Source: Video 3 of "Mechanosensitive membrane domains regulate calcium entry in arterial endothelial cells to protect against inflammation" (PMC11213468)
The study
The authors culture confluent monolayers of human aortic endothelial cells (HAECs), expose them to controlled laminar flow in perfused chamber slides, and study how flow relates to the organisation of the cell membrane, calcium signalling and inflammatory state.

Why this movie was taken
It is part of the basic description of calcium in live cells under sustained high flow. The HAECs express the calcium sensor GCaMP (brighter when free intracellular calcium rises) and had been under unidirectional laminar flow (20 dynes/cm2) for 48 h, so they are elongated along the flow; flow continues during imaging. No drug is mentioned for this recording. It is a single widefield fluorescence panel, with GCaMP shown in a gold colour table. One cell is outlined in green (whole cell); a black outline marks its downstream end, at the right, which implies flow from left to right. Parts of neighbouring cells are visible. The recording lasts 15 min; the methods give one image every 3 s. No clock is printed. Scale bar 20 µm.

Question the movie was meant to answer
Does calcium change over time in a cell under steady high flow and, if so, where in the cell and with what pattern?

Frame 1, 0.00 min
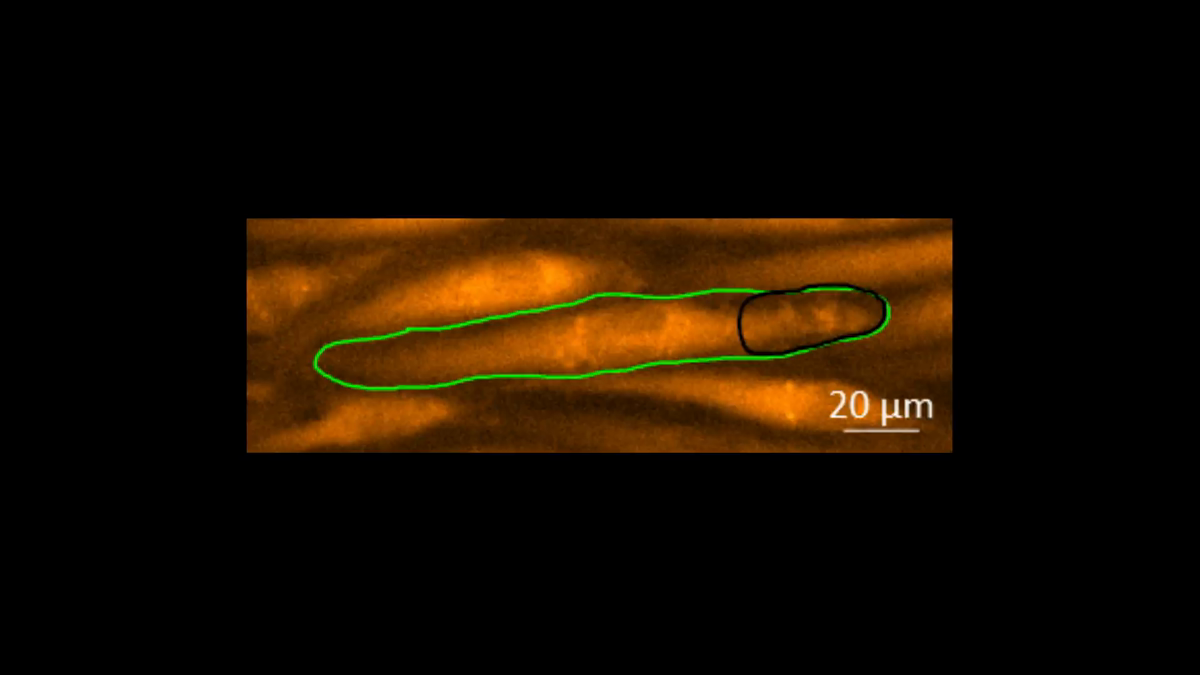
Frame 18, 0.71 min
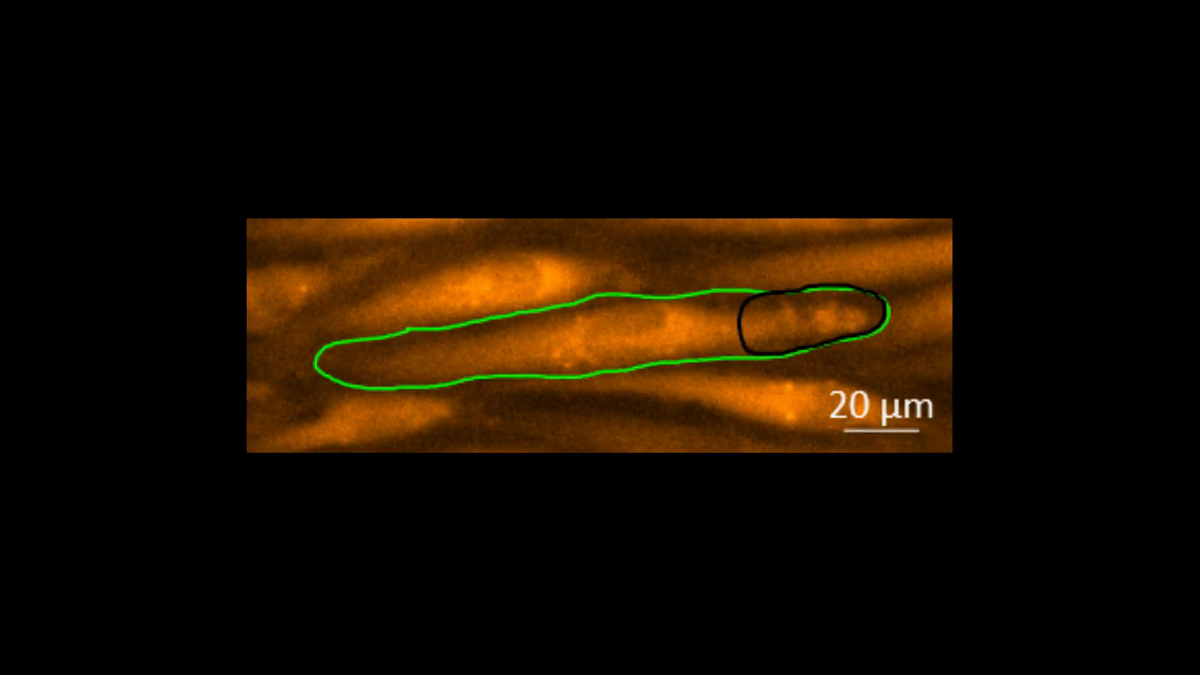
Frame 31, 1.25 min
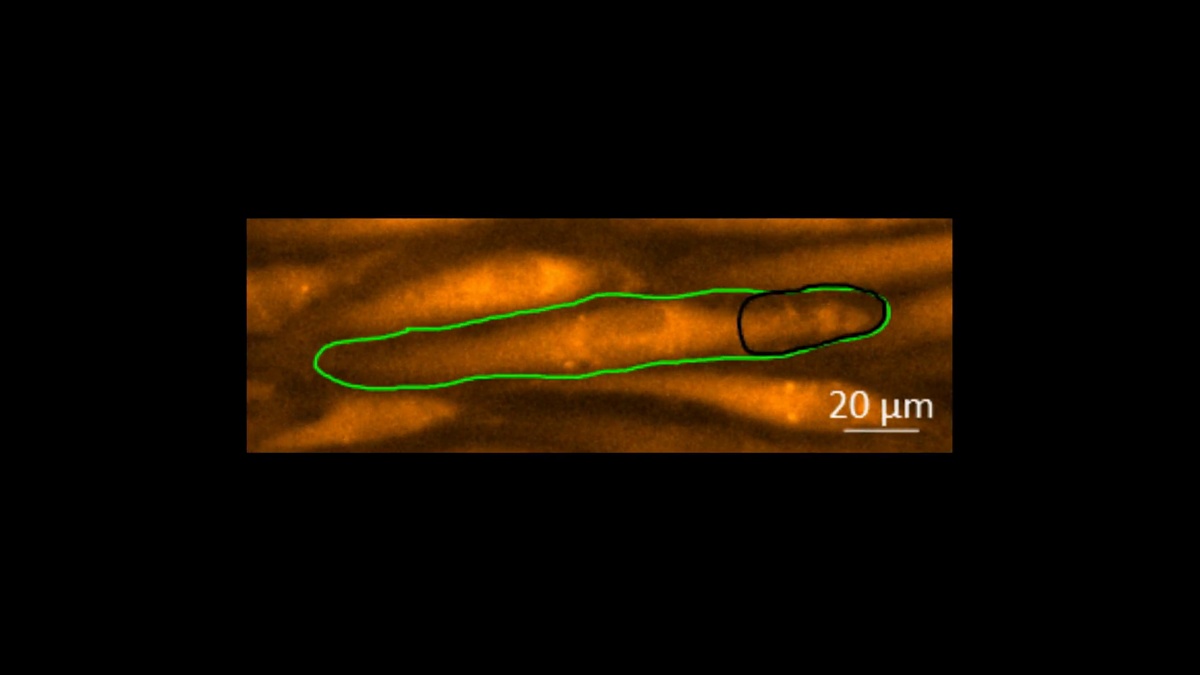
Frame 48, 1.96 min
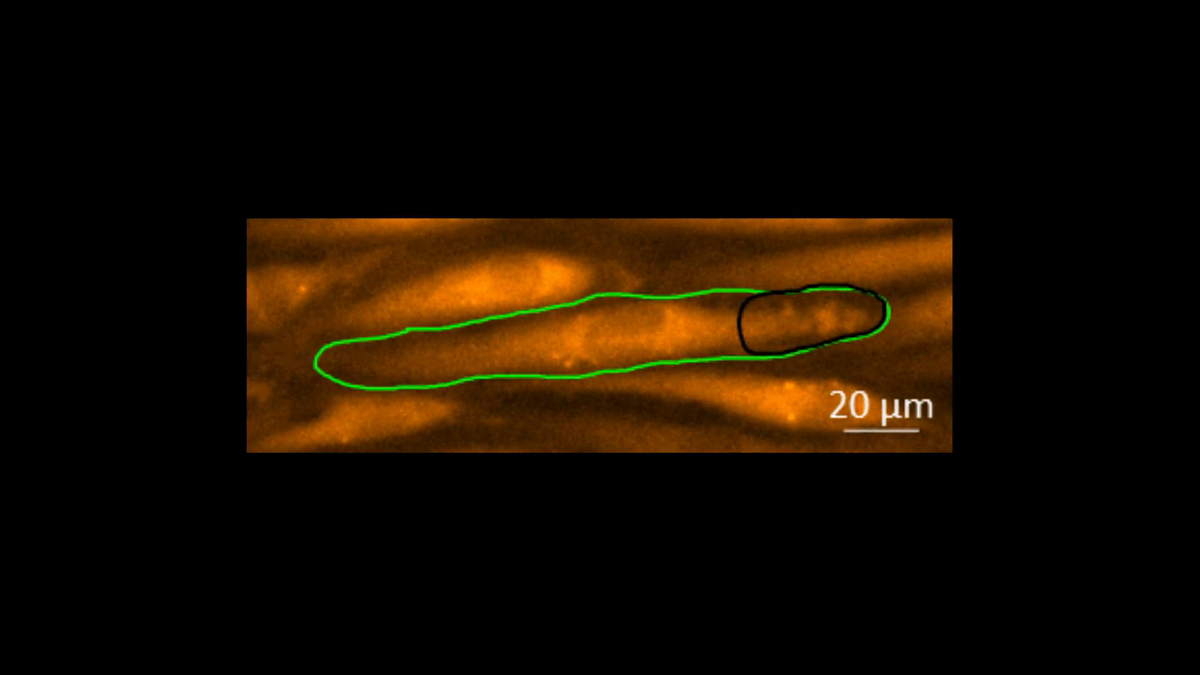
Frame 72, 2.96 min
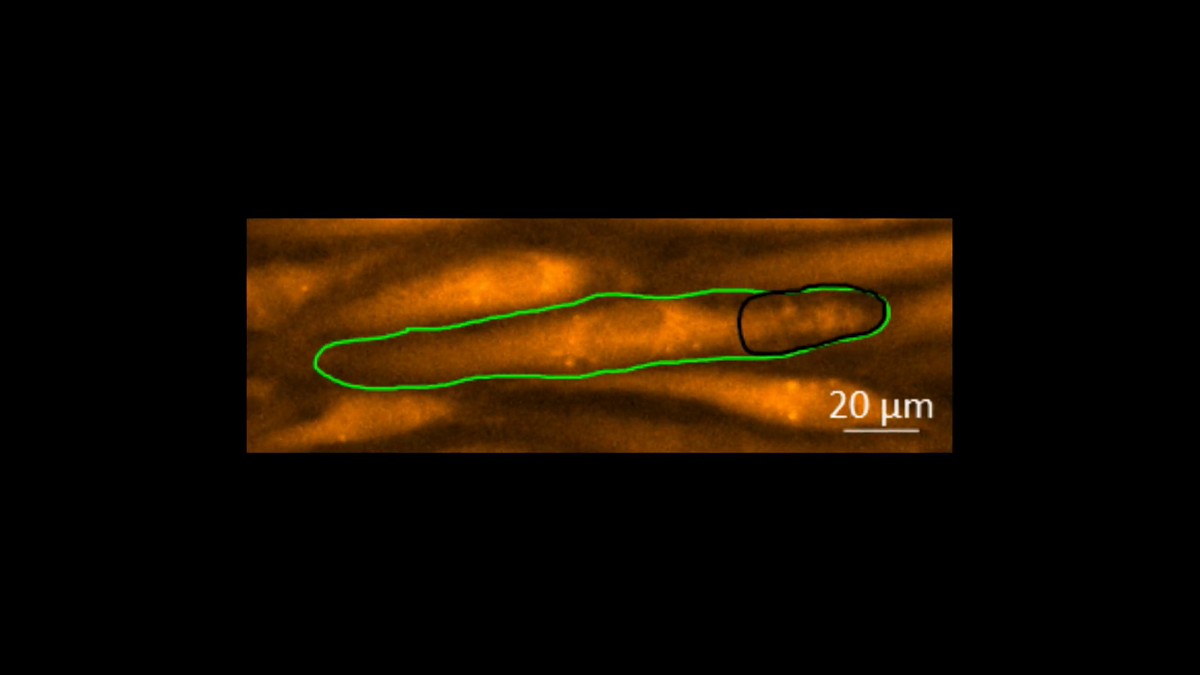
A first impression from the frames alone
The number of distinct images does not match a 15 min recording at 3 s per image, which affects every rate. The notes find a refresh every 15 s on the assigned clock, or every 6 file frames, and 366 frames divide into exactly 61 such samples. At the stated 3 s interval, 61 images would cover only 3 min. Either images were left out of the video, or the acquisition interval or total duration differs from the description. If the interval really were 3 s, the one-minute rhythm would be about 12 s, bursts would clear in 3-9 s, and tip withdrawal would be five times faster. The mechanistic reading of recovery and clearance depends on this.

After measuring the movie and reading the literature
Calcium movie shows one image per 15 seconds
The movie of one flow-aligned artery cell holds only 61 different pictures, most likely one about every 15 seconds rather than the stated 3, so it cannot show how fast the calcium bursts rise or fade and may miss some of them.

What cannot be run comes first: there are no raw timestamps here, so why the images are sparse stays inferred. One test also came out against a simple story, since this movie does not superimpose on the trace published for the same cell.

The biological question is how fast calcium at the downstream tip of a flow-aligned aortic cell rises and clears. Video 3 cannot answer it. Its 366 frames hold 61 different images, each shown six times; 60 of 60 boundaries are clean steps. The first reader's count is right.

What does one step represent? The frame counts of 6 of 6 files, including this one, fit four images per labelled minute, in high-flow, low-flow and static cells. In the other five files the steps are above chance but blurred, 27 to 44 of 60 in the 15-min files, and one of the five is the same recording. The bursts are a second, rough clock. In the paper's stills of this cell a burst is raised at 400, 404 and 408 s and gone by 420 s. At 3 s it would fill three to five images. In 8 of 8 tip bursts it is essentially one image, which excludes 3-4 s spacing. It does not single out 15 s: with half-widths of 12-14 s, eight isolated bursts have a 2-8% chance at 15 s and fit 20 s better. The value of 15 s rests on the count and the printed duration. The reader's alternative, a 12 s rhythm and tip withdrawal five times faster, is rejected.

The likely cause is that every fifth image of a 3 s series was exported. This is inferred, and the 4 s grid of the Figure 2B labels argues for caution.

The consequence is practical. Clearance within one image means only "less than about 15 s". In the model, a 12 s burst sampled every 15 s keeps on average 73% of its height, and 19% of 8 s bursts are caught at less than a fifth. Burst sizes and gaps in this movie should not be read as physiology. The published trace is densely sampled, so the paper's conclusions need not change.

The loose end is one cell. Three of ten plotted bursts fall in a quiet stretch of the movie, and no interval or offset fits better than shuffled data. A different recording or a clock offset would explain it; I read the trace by eye, so this is a lead. Seven of eight bursts fall on every fourth image, but the field as a whole shows no such locking.

This is a presentation artefact worth knowing before measuring rates, not a biological discovery.

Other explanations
1) Consecutive 3 s images, ~3 min in all (the reader's faster clock): rejected, <0.02. 0 of 8 bursts look like the 3-5 image events expected.
2) Acquired at 15 s, no thinning: ~0.2 for this file. For: the movie does not match the dense plot. Against: Methods 3 s, and the dense trace of the same cell.
3) A 4 s series unevenly thinned, or every 4th or 5th image (16 or 20 s): ~0.15. For: the 4 s labels of Fig 2B, and burst isolation fits 20 s better than 15 s. Against: 61 images would then span ~16 or 20 min, not 15.
4) Codec or decoder artefact: <0.02 for Video 3 (60/60 clean steps); compression does blur the steps in the other five files.
5) Uneven time base or a once-a-minute stimulus (7 of 8 tip bursts fall on image numbers divisible by 4): not supported. Across the field of the same recording 31/23/28/23 events by image number mod 4, Video 1 184/165/158/170; Video 5 is uneven at another phase (24/36/51/35).

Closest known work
PMC11213468 (opened; source, nearest): states the 3 s interval and plots this cell densely. Left as new: only that the video holds ~4 images per minute, and that it does not superimpose on the plot.
PMC7139994 (opened): endothelial TRPV4 calcium in mouse carotid artery at 8 frames/s, median event durations 1.25-4.9 s. Same channel, much faster sampling; different preparation, not flow-aligned tips.
PMC13686567 (opened): audit of another imaging paper finding incomplete deposited images and metadata. Same general kind of finding, different paper.
PMC8648560 (not opened; abstract only): tool for recording microscopy metadata.

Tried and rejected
Minute-locked activity across cells: no consistent mod-4 excess. Fit of movie to published trace over interval and offset: no better than shuffled; positive control recovered. Longest-quiet-run simulation: uninformative, since the published trace ends quietly. Video 1 as parent recording: by eye a different, wider field. Video 2 as independent repeat: it is the same recording. Single-image events in whole fields (both neighbours below 0.2): 0.79 of 105 (Video 2), 0.64 of 146 (Video 5), 0.48 of 23 (Video 4), 0.73 of 677 (Video 1), 0.25 of 4 (Video 11); a sizeable minority last longer, so burst duration is not uniform and bursts are only a rough clock.

